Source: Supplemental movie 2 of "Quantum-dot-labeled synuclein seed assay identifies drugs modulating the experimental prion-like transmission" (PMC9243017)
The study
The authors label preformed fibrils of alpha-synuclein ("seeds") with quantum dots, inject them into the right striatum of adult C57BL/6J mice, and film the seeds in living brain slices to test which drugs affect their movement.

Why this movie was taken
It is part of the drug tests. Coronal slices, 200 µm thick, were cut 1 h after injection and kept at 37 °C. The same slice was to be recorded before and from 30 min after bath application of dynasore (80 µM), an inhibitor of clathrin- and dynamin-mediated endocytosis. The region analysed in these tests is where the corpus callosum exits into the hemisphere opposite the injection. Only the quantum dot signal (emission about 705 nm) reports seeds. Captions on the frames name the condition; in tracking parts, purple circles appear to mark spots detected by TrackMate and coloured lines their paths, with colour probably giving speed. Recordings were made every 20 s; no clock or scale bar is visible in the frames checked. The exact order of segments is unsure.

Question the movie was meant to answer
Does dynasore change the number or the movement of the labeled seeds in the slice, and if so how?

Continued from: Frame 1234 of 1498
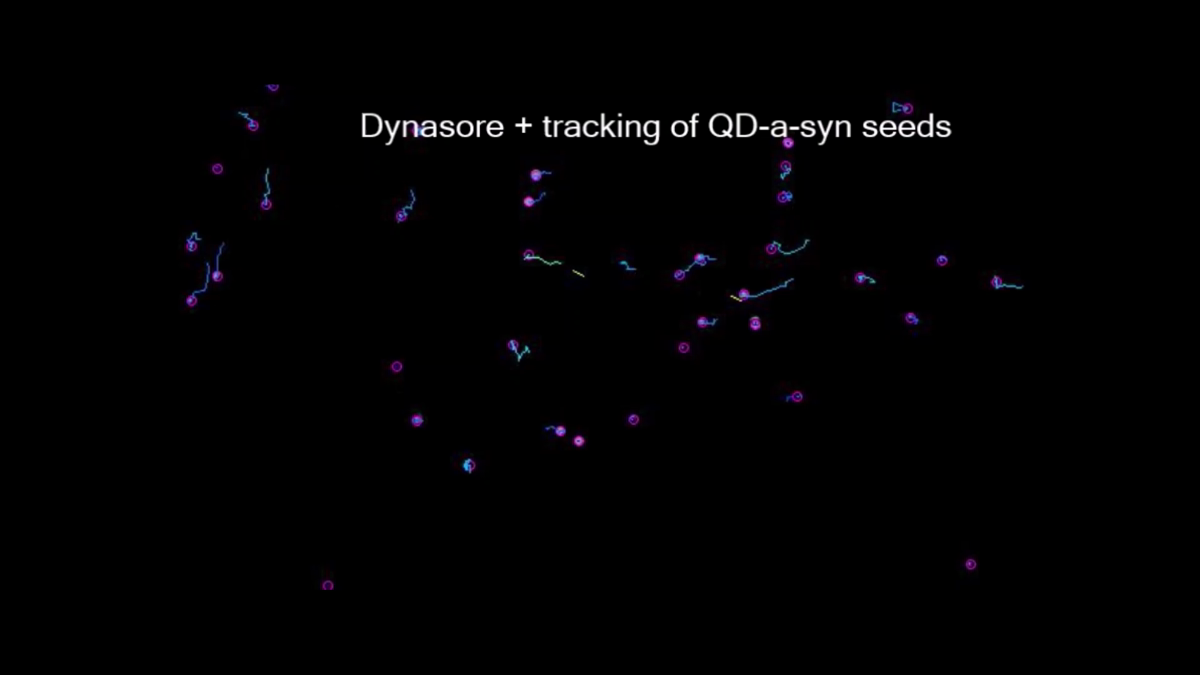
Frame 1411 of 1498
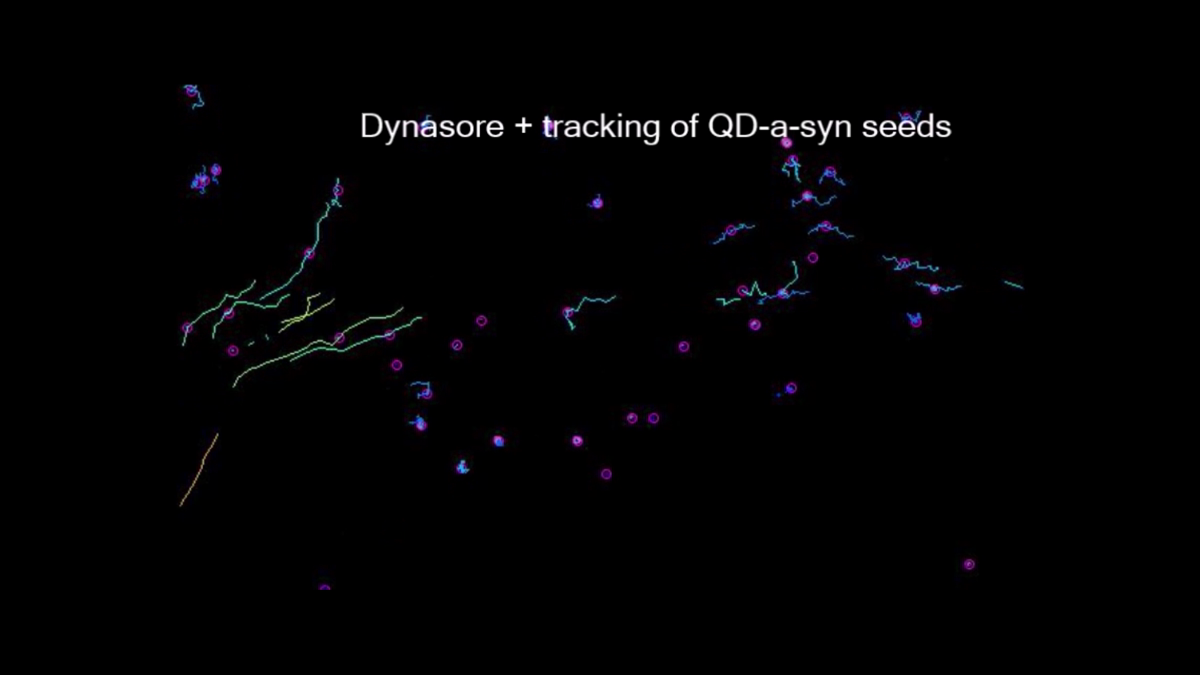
Seed traffic under dynasore picks up at the medial bend instead of dying away. Small seeds enter there one after another from the midline side. Some climb into the presumed cortex, the first slowing as it rises, while at least two follow each other along nearly the same path into the callosum-cortex border at about 0.8 µm/s. They cover several times more distance than seeds farther along the callosum over the same interval. Reused paths fit either a shared axon bundle or fluid channelled along fibres; the sudden group arrival leans toward flow.

Seeds farther from the midline advance steadily but more slowly. One pauses, then accelerates past a held seed, and the member of the border pair that moves toward the midline slows to a stop. Both repeat the raw recording. Many deeper seeds stay put, as expected if attached.

Paths now extend both behind and ahead of seeds, so the short tracks at the start partly reflected a limited display window. Circles do not become fewer, although some surround little signal. Any reduction therefore has to rest on matched measurements against the baseline.

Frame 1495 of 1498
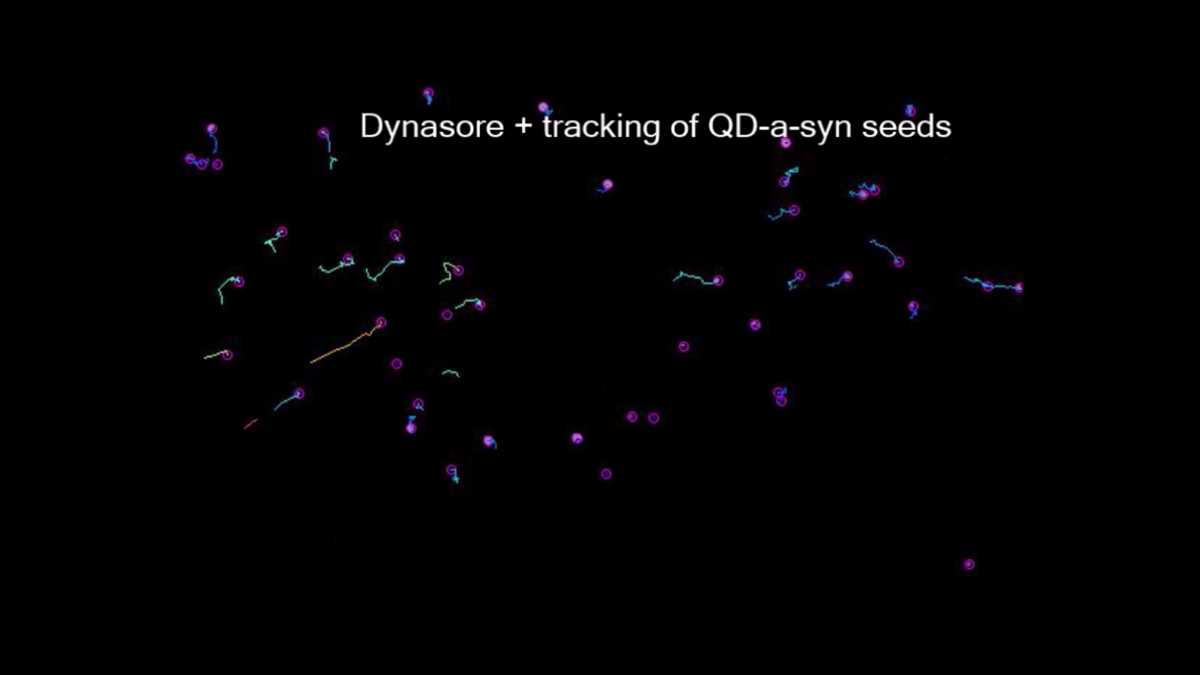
Under dynasore, seeds still arrive at the medial bend in the last images, and travellers lose speed after passing it. The fastest seed sweeps up a smooth oblique path from the deeper, midline side at about 1.1 µm/s, then slows to roughly 0.3 µm/s as it nears the callosum-cortex border. Seeds ahead of it have already slowed, and some paths become crooked or hook back. Because slowing comes at different times but similar stages of the route, a sudden drug-induced arrest is unlikely. Fluid spreading from a narrow passage would fit well; axonal cargo meeting obstacles or pausing is still possible.

Farther from the midline, several seeds keep advancing, so transport has not failed across the slice. Many deeper seeds hold still, while a few below the stream creep toward the midline, against it.

The final shortening of tracks is again probably the display running out. Dynasore leaves movement intact here; whether it reduces seed number or average speed cannot be settled without matched focus and detection and an equally long untreated control, and no such control is shown.

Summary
Alpha-synuclein seeds, reported by their quantum dots, divide in this living slice into held seeds and travellers. Held seeds are probably attached to membrane or matrix. The steep limb at the bend most likely comes from the midline, so travellers round this medial bend and follow the corpus callosum and its cortical border outward, away from the injected side; some enter cortex or move toward striatum. In the untreated recording (frames 214-481, 30 minutes), they moved at roughly 0.1-0.8 µm/s, and some stopped and restarted. Motors hauling endosomes could do this, but shared routes, unevenly moving neighbours and crossings into cortex also fit fluid flow.

Under dynasore (961-1231, probably 30-60 minutes after application), seeds still travelled at about 0.1-0.8 µm/s, one briefly at 1.1, and new ones rounded the bend late in the recording, slowing along the route (1411-1495). Blocked dynamin should limit new vesicles, but older endosomes or extracellular seeds could keep moving.

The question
Partly answered. Fewer seeds are detected under dynasore: about 28 spots per image against 52 before, and about 14 tracked travellers at a time against 27. Those travellers also look slower, with a median of about 0.16 µm/s over 3-minute spans against 0.26. But the movie does not tie either drop to the drug. Circles in the untreated tracking already fell from about 240 to 145 (484-745), and untreated speed slid from about 0.30 to 0.19 µm/s; under dynasore neither fell further, and speed rose slightly. Much of the loss is of seemingly held spots, which blocked endocytosis alone should not remove. The treated slice is also imaged with a softer, probably different focal plane, and the held striatal pair is about 40% dimmer at peak. So dynasore does not abolish movement; fewer and slower seeds are observed, but the cause is unproven without matched focus and an untreated time control.

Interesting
1. Seeds arrive at the medial bend in a group late under dynasore, at 0.8-1.1 µm/s, then slow along the route. Fluid spreading from a channel between fibres could explain this, or cargo meeting obstacles. The study's dynein-inhibitor movie loses nearly all callosal tracks, which favours motors, but it too is not matched for time or image quality. I am confident of the pattern, less of the cause. Inert quantum dots or beads beside the seeds would show flow.

2. Seeds stop and restart, before and under dynasore, beside others that stay held. This could be reversible binding, snagging or motor pausing. I am confident of the behaviour, unsure of the mechanism. Faster imaging with labelled axons and endosomes, plus heparin to compete for proteoglycan binding, would help.

3. Large clumps, roughly 20 µm across or more in the image, travel alongside small seeds and move through cortex; one near the callosum-striatum border tripled in apparent area within about two minutes before the drug. If truly that large, they cannot be inside callosal axons. I am fairly confident they move, but blur may inflate their size and overlap in depth could mimic joining. Confocal stacks with a membrane label and electron microscopy could locate them.

